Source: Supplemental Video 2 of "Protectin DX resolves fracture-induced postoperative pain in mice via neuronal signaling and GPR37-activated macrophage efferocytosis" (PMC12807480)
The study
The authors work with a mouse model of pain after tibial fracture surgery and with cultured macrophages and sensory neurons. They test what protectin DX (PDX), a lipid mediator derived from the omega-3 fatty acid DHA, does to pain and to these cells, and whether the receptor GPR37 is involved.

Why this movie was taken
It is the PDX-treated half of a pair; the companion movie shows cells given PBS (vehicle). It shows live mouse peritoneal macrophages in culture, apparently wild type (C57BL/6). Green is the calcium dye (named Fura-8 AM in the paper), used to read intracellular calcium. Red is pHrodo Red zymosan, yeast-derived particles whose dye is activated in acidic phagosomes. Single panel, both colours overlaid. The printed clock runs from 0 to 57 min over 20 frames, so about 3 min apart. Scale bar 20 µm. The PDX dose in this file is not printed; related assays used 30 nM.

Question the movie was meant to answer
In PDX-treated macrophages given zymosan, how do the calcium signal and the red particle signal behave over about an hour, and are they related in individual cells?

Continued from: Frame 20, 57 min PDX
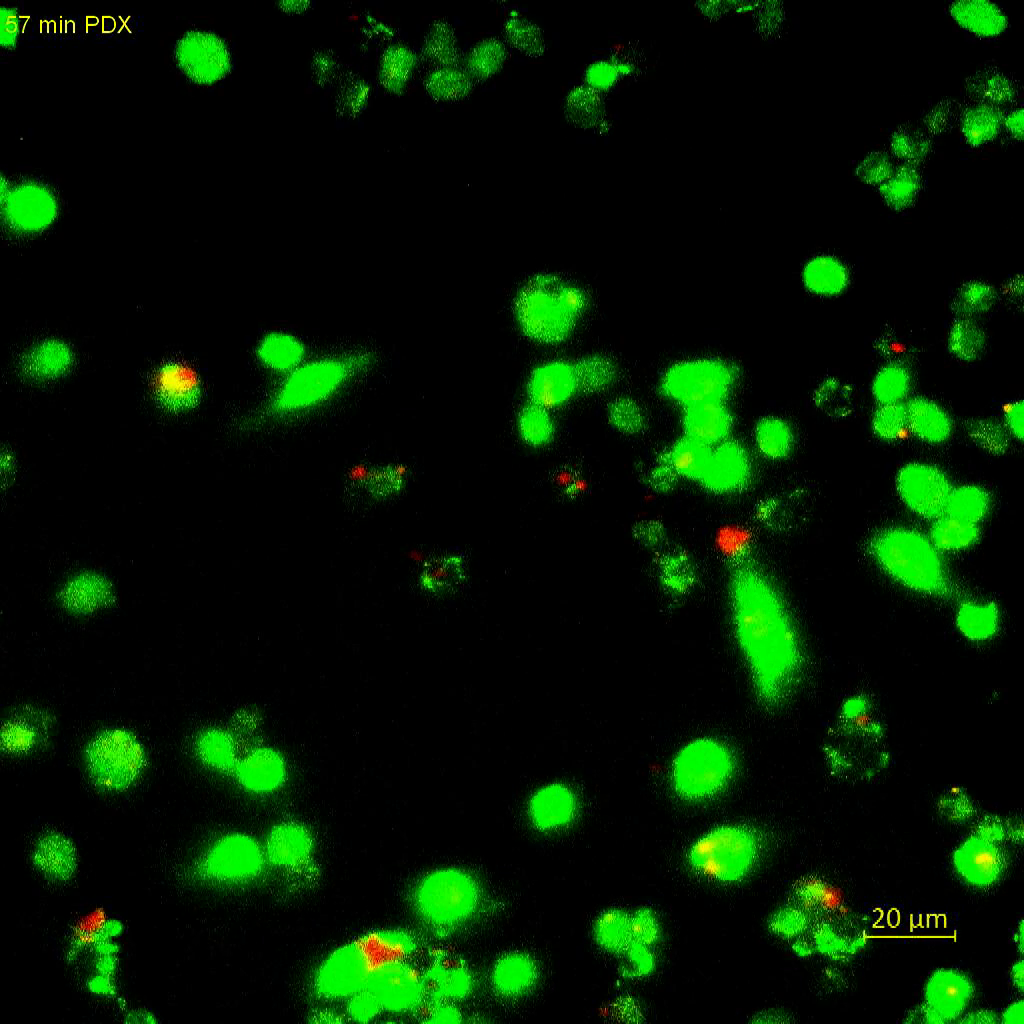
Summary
Peritoneal macrophages bind zymosan, engulf it by actin-driven reaching and acidify the phagosome, where pHrodo brightens. A related mediator, NPD1, raises macrophage calcium and increases zymosan uptake through GPR37 (PMC9692891). Here some cells already hold pHrodo-positive cargo at 0 min. From about 6 to 18 min the calcium dye brightens in many spread macrophages and in some round cells, and several cells extend arms onto a shared particle cluster. One lone elongated macrophage shows a brief peak at 9 min that falls back by 12 min. Elsewhere the signal mostly plateaus, perhaps through display saturation. By 27 min two cells appear to draw in bound particles, although sealing is not visible.

The two-particle macrophage and a cell at the cluster abruptly lose cytosolic dye between 27 and 30 min, leaving granules. Similar losses start by 6 min and recur to 57 min, so membrane rupture is likely. By 36 min surviving neighbours have withdrawn from the cluster; many then round up. Late pHrodo prominence, including in the large bottom group, is unmasking as overlying dye disappears.

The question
The movie answers this partly. Calcium-dye signal rises early, stays high in most survivors, and falls abruptly in cells that probably rupture. The pHrodo signal shows no general rise: most compact spots fade by about half or more over the hour, through focus, bleaching or masking. The clear exception is the small cargo-bearing cell at left, whose pHrodo signal doubles by 27 min with little calcium-dye change, while the two-particle macrophage doubles its calcium-dye signal by 18 min without a pHrodo gain. Sustained calcium and acidification are therefore loosely related at best in single cells, although 3 min sampling would miss brief transients.

In the vehicle movie, cells start nearly dark, brighten gradually to a plateau around 36 to 45 min, and pHrodo-positive area grows by about half. PDX cells are already bright, with far more pHrodo signal, at 0 min. This fits earlier calcium and uptake with PDX, but the starting states differ too much, and loading and display settings are unknown. With Fura-8, even signal direction depends on excitation wavelength.

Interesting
1. Macrophages with and without evident cargo lose cytosolic dye within single 3 min intervals, leaving granules, and many vehicle cells do the same, so PDX is not required. This probably reflects lytic death. Pyroptotic corpses keep their organelles (PMC10611922), and in macrophages calcium rises about 12 to 15 min before propidium iodide enters (PMC6294780), so some bright cells could already be dying; light damage is an alternative. I am fairly sure of rupture but not its cause. Add propidium iodide, vary light and zymosan, and use gasdermin D-deficient cells.

2. Cargo still gives pHrodo signal after apparent rupture, in the two-particle remnant from 30 to 57 min. Phagosomes may stay sealed and acidic, or the dye may keep residual fluorescence. The persistence is clear; its meaning is not. Add bafilomycin or nigericin after rupture, and test phagosome sealing with a membrane-impermeant quencher.

3. Some cells brighten late, including the rounded upper-left cell and those beside the right-hand spindle cell (36 to 57 min), while neighbours rupture. ATP from dying cells could raise their calcium, but rounding or focus could also brighten them, and the upper-left cell had fired before; my confidence is low. Test apyrase or P2 receptor blockers with properly ratiometric imaging, and identify the cells using F4/80 and CD19.

